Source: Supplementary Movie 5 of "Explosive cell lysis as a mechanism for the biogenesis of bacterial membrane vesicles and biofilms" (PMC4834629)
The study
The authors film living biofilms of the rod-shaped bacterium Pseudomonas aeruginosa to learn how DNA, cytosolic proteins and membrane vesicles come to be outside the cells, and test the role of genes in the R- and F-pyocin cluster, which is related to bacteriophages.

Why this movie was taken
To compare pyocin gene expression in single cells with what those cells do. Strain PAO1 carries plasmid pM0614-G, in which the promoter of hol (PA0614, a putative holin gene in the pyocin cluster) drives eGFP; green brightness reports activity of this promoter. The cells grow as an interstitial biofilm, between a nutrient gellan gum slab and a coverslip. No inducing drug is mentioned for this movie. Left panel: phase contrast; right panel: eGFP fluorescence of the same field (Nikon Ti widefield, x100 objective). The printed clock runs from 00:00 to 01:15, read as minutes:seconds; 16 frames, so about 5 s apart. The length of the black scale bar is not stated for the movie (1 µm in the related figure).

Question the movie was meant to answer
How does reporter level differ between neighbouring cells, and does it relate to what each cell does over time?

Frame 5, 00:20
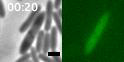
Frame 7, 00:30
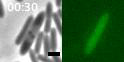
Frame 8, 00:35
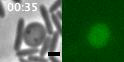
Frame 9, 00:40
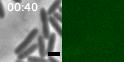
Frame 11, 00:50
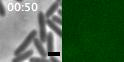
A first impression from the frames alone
Small phase-dark bodies sit in the pale mid-region before rounding, and two similar ones lie off-centre in the sphere. Seen: by 00:25-00:30 a compact dark spot stands out in the pale middle of the rod. At 00:35 the dense poles are gone and the cytoplasm looks nearly even, yet two dark patches remain, one close to the envelope. By 00:40 neither is visible. Inference: something cohesive or envelope-attached may resist the mixing that erases the dense poles, for example a condensed nucleoid, polyphosphate or other storage granule, an aggregate, or a packed array of pyocin particles. It would then be dispersed or ejected at the burst. Whether the spots before and after rounding are the same objects cannot be tracked at 5 s intervals. The eGFP shows no matching holes or foci at this resolution.

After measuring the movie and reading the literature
Dark granules seen before and after one cell rounds
One bacterium about to burst shows two small dark bodies near its middle and, five seconds later, two similar bodies inside the ball it has become, most simply explained as ordinary dense granules that do not dissolve when the cell rounds up.

The test that would settle this, following marked bodies through rounding, cannot be run: frames are 5 s apart and no movie stains DNA, polyphosphate or pyocins. The one other cell seen in both states goes against general survival. In Movie 4 a rod with a mid-cell dark body became a sphere with none.

In the present movie the observation holds, in one cell. The doomed, reporter-bright rod has two small dark bodies in its pale middle, present from the first frame and not just the last ten seconds; tracking of the second one is rough. At 00:35 the dense poles have mixed away, yet exactly two dark bodies stand out in the sphere, about a third as deep as the whole cell's phase contrast. A stricter test recovered only one, but Figure 3d prints the same moment more sharply with both. At 00:40 none is visible. Two before and two after suggests the same objects; that is inference. They are off-centre, but attachment to the envelope is not shown. There is no green focus, and the slight deficit at one spot is unproven.

No clear repeat was found in four other phase-contrast spheres. Movie 4's has none. Movie 3's long-lived cell has none in 11 frames, and its bursting cell has one faint blob in one of six. Movie 1 is ambiguous because contrast is poor. Movie 9, with membrane stain, shows an empty sphere, which argues weakly against membrane folds.

The most useful evidence is in the paper itself. Figure 2b shows drug-stressed rods with rows of dark dots, some round cells with dots, and free dots outside cells in the ciprofloxacin panel (by eye). Such dots are therefore not confined to cells on the point of bursting. With published polyphosphate granules lying in the nucleoid region of P. aeruginosa, an ordinary storage granule is the leading explanation, about 50%. A protein aggregate is possible. Pyocin clusters are less likely: in P. protegens tagged tailocins move to the poles before lysis, whereas these bodies stay central.

Movie 4 leaves a compact particle outside after one burst for about 38 s, but it was not seen inside the sphere and may be membrane debris, so release of intact granules is not shown.

The paper prints the bodies without describing them in the passages I read. What is new is small: in one cell, granule-like bodies remain visible across rounding. Their substance and fate are untested.

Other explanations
1. Pyocin (R/F tailocin) cluster, about 12%. For: the hol reporter is on; tagged P. protegens tailocins begin at the cell centre. Against: those collect at the poles before lysis, these stay central. Untested here: no tagged pyocin and no structural mutant movie. 
2. Membrane fold, vesicle or debris above or below the cell, about 10%. For: widefield phase cannot separate depth. Against: bodies stay with the cell for 30 s before rounding; a membrane-stained sphere has an empty interior until it bursts, though n = 1 and another strain. 
3. Condensed nucleoid, about 8%. For: central. Against: nucleoids are normally phase-pale (established knowledge) and the pale middle is the better candidate. Untested: no DNA dye in this movie. 
4. Noise, compression or focus, about 5%. Against: z 9.0 and 8.6, seven frames, sharper published figure. For: one test recovered only one of the two. 
Separately, that the pair before and the pair after are the same objects: about 75%, inference from equal number and look.

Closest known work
Nearest in explanation: PMC9239181 (opened, passages), polyphosphate granules of P. aeruginosa in the nucleoid region under nitrogen starvation. Same: discrete dense bodies along the cell middle. Differs: starved PA14, electron microscopy and stains, nothing on rounding or bursting in the passages read. 
Nearest in event: PMC7815802 (opened, passages), tagged R-tailocins of P. protegens made centrally, moved to poles as foci, then spheroplast and explosive lysis. Differs: polar, fluorescent, other species, mitomycin C. 
PMC4834629 (source, opened): same images, bodies not described. 
PMC8609362 (opened, passages): pyocin-expressing cells explode, sometimes through spheres, leaving debris; no such bodies in passages read. 
PMC10896071 (opened, passages): spheroplasts and explosive lysis under levofloxacin; same remark. 
PMC8131026: abstract only. 
Left as new: only that granule-like bodies remain visible across rounding in one cell.

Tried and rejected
Green-based axis was about 2.5 px off; redone on phase. Apparent green dimness at spot A (93 against 116) was mostly offset and edge; corrected. Circle finding in Movie 3 failed and was rough; a common fit with common blur replaced it. Results of that fit: Movie 3 long-lived cell 0 of 11 frames; an earlier rough fit gave one blob, depth -15, not reproduced. Movie 3 bursting cell 1 of 6 frames, depth 0.17, z 5.8 in the last sampled frame only. Movie 4 sphere 0 of 2 frames. Movie 1: a weak central blob in frame 5 (z 3.3), none passing in frame 4, though a central dot is visible by eye in both; background contrast there is only 10-15 grey levels, so not counted either way. Movie 4 event 2 rod: mid-cell dip 39 against 48 and 60 (frame 28), shrinking to about 46 against 50 and 62 (frame 32); LoG peaks there were mixed with cell borders. Non-bursting rods in the movies were not counted for spots.

